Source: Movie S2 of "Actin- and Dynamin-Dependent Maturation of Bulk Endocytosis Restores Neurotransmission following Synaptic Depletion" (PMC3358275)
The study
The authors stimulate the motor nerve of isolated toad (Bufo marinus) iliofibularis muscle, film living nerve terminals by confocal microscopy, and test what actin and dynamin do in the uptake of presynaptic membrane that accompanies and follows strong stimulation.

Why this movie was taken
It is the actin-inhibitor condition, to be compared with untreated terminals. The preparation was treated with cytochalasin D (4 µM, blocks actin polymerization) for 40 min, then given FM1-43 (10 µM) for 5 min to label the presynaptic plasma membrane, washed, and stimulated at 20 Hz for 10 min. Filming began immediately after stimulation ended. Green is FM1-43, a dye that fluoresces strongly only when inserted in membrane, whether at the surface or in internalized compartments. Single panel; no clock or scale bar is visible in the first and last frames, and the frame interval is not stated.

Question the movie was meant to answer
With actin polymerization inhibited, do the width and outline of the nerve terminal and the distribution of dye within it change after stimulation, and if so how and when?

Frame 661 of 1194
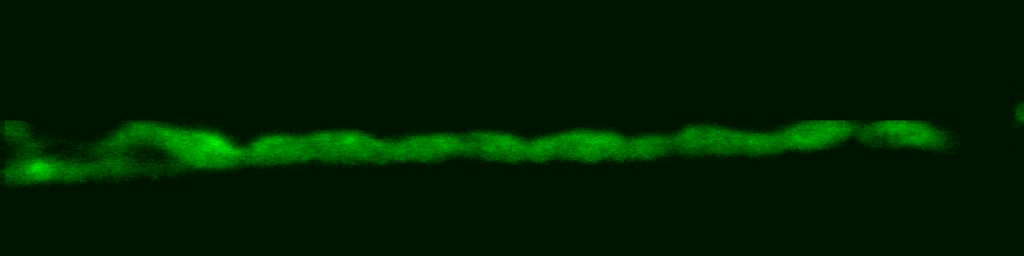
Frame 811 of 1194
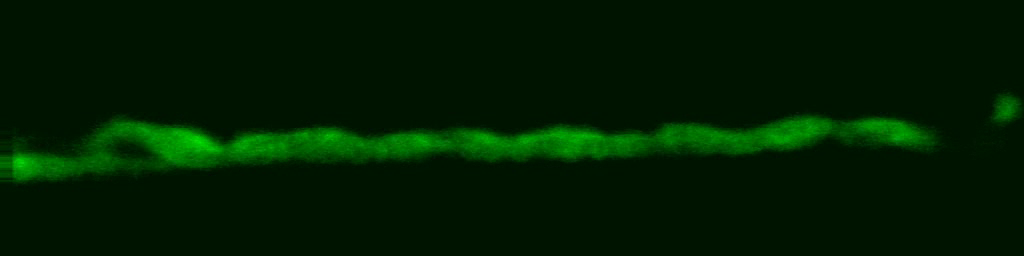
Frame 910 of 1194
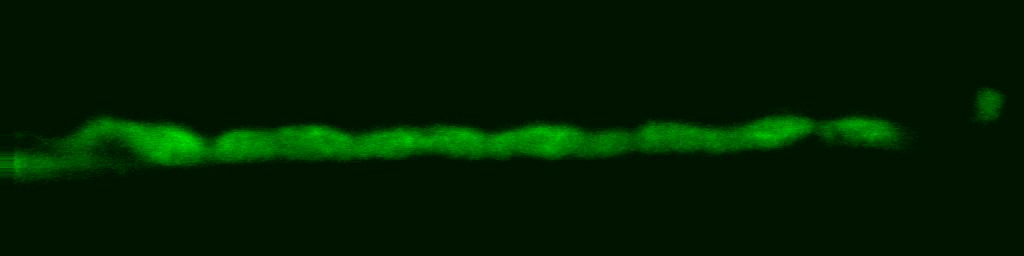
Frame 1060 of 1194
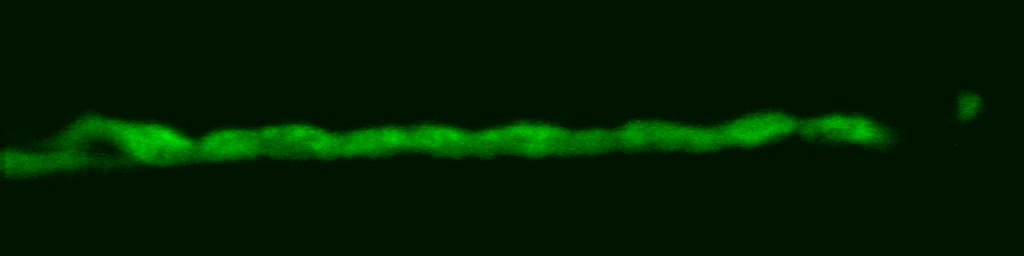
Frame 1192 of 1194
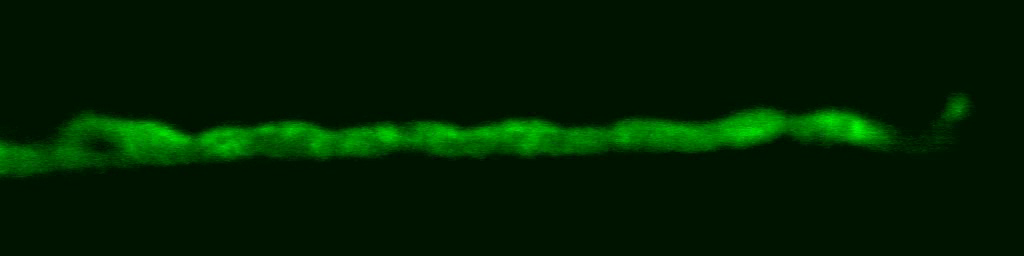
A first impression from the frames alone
Late, lasting FM1-43 patches appear despite cytochalasin D. Seen: label in these varicosities is fairly smooth for most of the movie, then becomes patchy. In the close-ups, the first varicosity past the constriction is nearly even at frames 1060-1089. It has a distinct patch in its lower centre at 1123, which is still there at 1157 and 1192. Established: in other terminals, internalized FM dye collects in vesicle clusters and endosomes. Inference: a slow route that needs little new actin may gather dye, or previously dispersed labelled vesicles may be clustering or fusing without any new uptake. A slow depth drift exposing uneven membrane is the main rival.

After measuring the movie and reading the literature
Late dye patches in actin-drugged nerve ending
In three of five neighbouring swellings of one toad nerve ending treated with an actin-blocking drug, membrane dye became gathered into lasting patches about a micrometre wide near the end of the recording, but a slow shift of focal depth or the drug wearing off could also explain it.

The deciding tests, a matched z-stack, surface-dye removal and proof that drug was still present, cannot be run on this material, so cause is open. What follows is one terminal in one movie.

After exhausting stimulation, untreated toad motor terminals swell, collapse and pack retrieved membrane into bright balls and donuts. The paper says cytochalasin D stops both the swelling and the donuts. The first reader noticed that the dye in the cytochalasin movie becomes patchy at the very end.

That is seen in three of five proximal varicosities. Choosing bright and dim pixels on half the frames and measuring the other half, contrast rises late above each varicosity's own past in the first (1.26-1.36 to 1.50), second (1.38-1.48 to 1.63) and third (1.29-1.35 to 1.61). The fourth is not above its early values, the fifth rises slowly from the start, and the distal chain does not change. The third, not the first, is clearest, and the dye was never perfectly smooth. The first varicosity's final pattern emerges between frames 1080 and 1150. Patches brighten while surroundings dim at constant mean in the first and third: redistribution rather than net gain, or a shifted optical section.

Lateral blur alone is excluded, and brightness, edge sharpness and width do not predict the rise in the first three varicosities. Focus excursions in the first 150 frames never show the first varicosity's late pattern. During an excursion at frame 1145 the third varicosity keeps more contrast than in earlier dips.

Against this, the first and second varicosities fail that excursion test. The distal half becomes smoother, wider and brighter in the same period, and the pattern drifts from about frame 700. Depth or tilt drift therefore stays at about 40%, real rearrangement at about 50%.

If real, the mechanism is untested. Clear lumens are not seen, so endosomes, vesicle clusters and surface hotspots cannot be told apart. The caption says wash in normal Ringer's, while Results and Methods say inhibitor stayed present; after wash-out this would be delayed ordinary maturation.

The passages read do not mention the patches. Fig 5A seems to show the same terminal smooth at 2400 s and plots only surface area; Fig 8 follows recovery for under four minutes. A review cites frog work where cytochalasin D left FM1-43 uptake unaffected, so what remains new is modest: late, weaker patchiness in part of one drugged terminal.

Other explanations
1. Slow depth or tilt drift brings an uneven layer into the section: about 40%.
- For: opposite distal change, widening, debris entering at right, gradual pattern drift from about frame 700; contrast in v1 and v2 during the frame-1145 excursion falls to earlier levels. Opposed patch/interpatch changes can also arise this way.
- Against: v3 excursion result; no early excursion shows the v1 pattern; covariate-adjusted rise in v1-v3. The depth range sampled early is unknown.

2. Noise, compression, gain or lateral blur: under 5%. Noise index 0.008-0.013; held-out frames agree; blur control.

3. Laser or dye toxicity over a long recording: about 5%, untested; no obvious blebbing.

4. If the rearrangement is real, drug wash-out. The Movie S2 caption says washed in normal Ringer's; Results and Methods say inhibitor stayed present. Recovering actin would make this delayed ordinary maturation. About one third of the real case.

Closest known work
Nearest: PMC3358275 (source, opened). Same: micrometre FM1-43 patches after 20 Hz in toad terminals, as balls then donuts. Differs: untreated; under cytochalasin D it reports inhibition. What is left as new is only the late, weaker patchiness in 3 of 5 varicosities of its own cytochalasin movie.

PMC8931529 (review, opened at keyword passages): cites Betz and Henkel 1994 that cytochalasin D does not affect FM1-43 uptake or release at frog junctions, and Richards 2004 that latrunculin A reduces uptake. Same: dye handling persisting under this drug. Differs: amount of uptake, not late patches. Primary papers not opened.

PMC6031744 (review, opened at keyword passages): slow retrieval with half-time near 8 min in frog terminals; cites the source as cytochalasin D preventing initiation of bulk endocytosis. Differs: no late event under drug.

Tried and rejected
- All five proximal varicosities becoming patchy: rejected, 3 of 5.
- The late-chosen ROI ratio as proof in v5 and distal: rejected; it rises (1.17 to 1.52 and 1.09 to 1.36 from frames 400-800 to the end), but held-out own-epoch contrast shows pattern change without a distinct late rise.
- 'Patches survive the frame-1145 focus excursion' as a general claim (visual impression): narrowed to v3 by a check.
- Lateral blur alone, noise, duplicated frames: rejected.
- A single abrupt refocus: not favoured, onset is staggered. Brightness steps near frames 150, 470, 540, 1040 and 1150 exist.
- Net dye gain in v1/v3 after frame 1000: not seen.
- Constriction-to-gap length as a clock for Fig 5A: too noisy.
- Nine literature searches gave no direct match; title and abstract matching only.

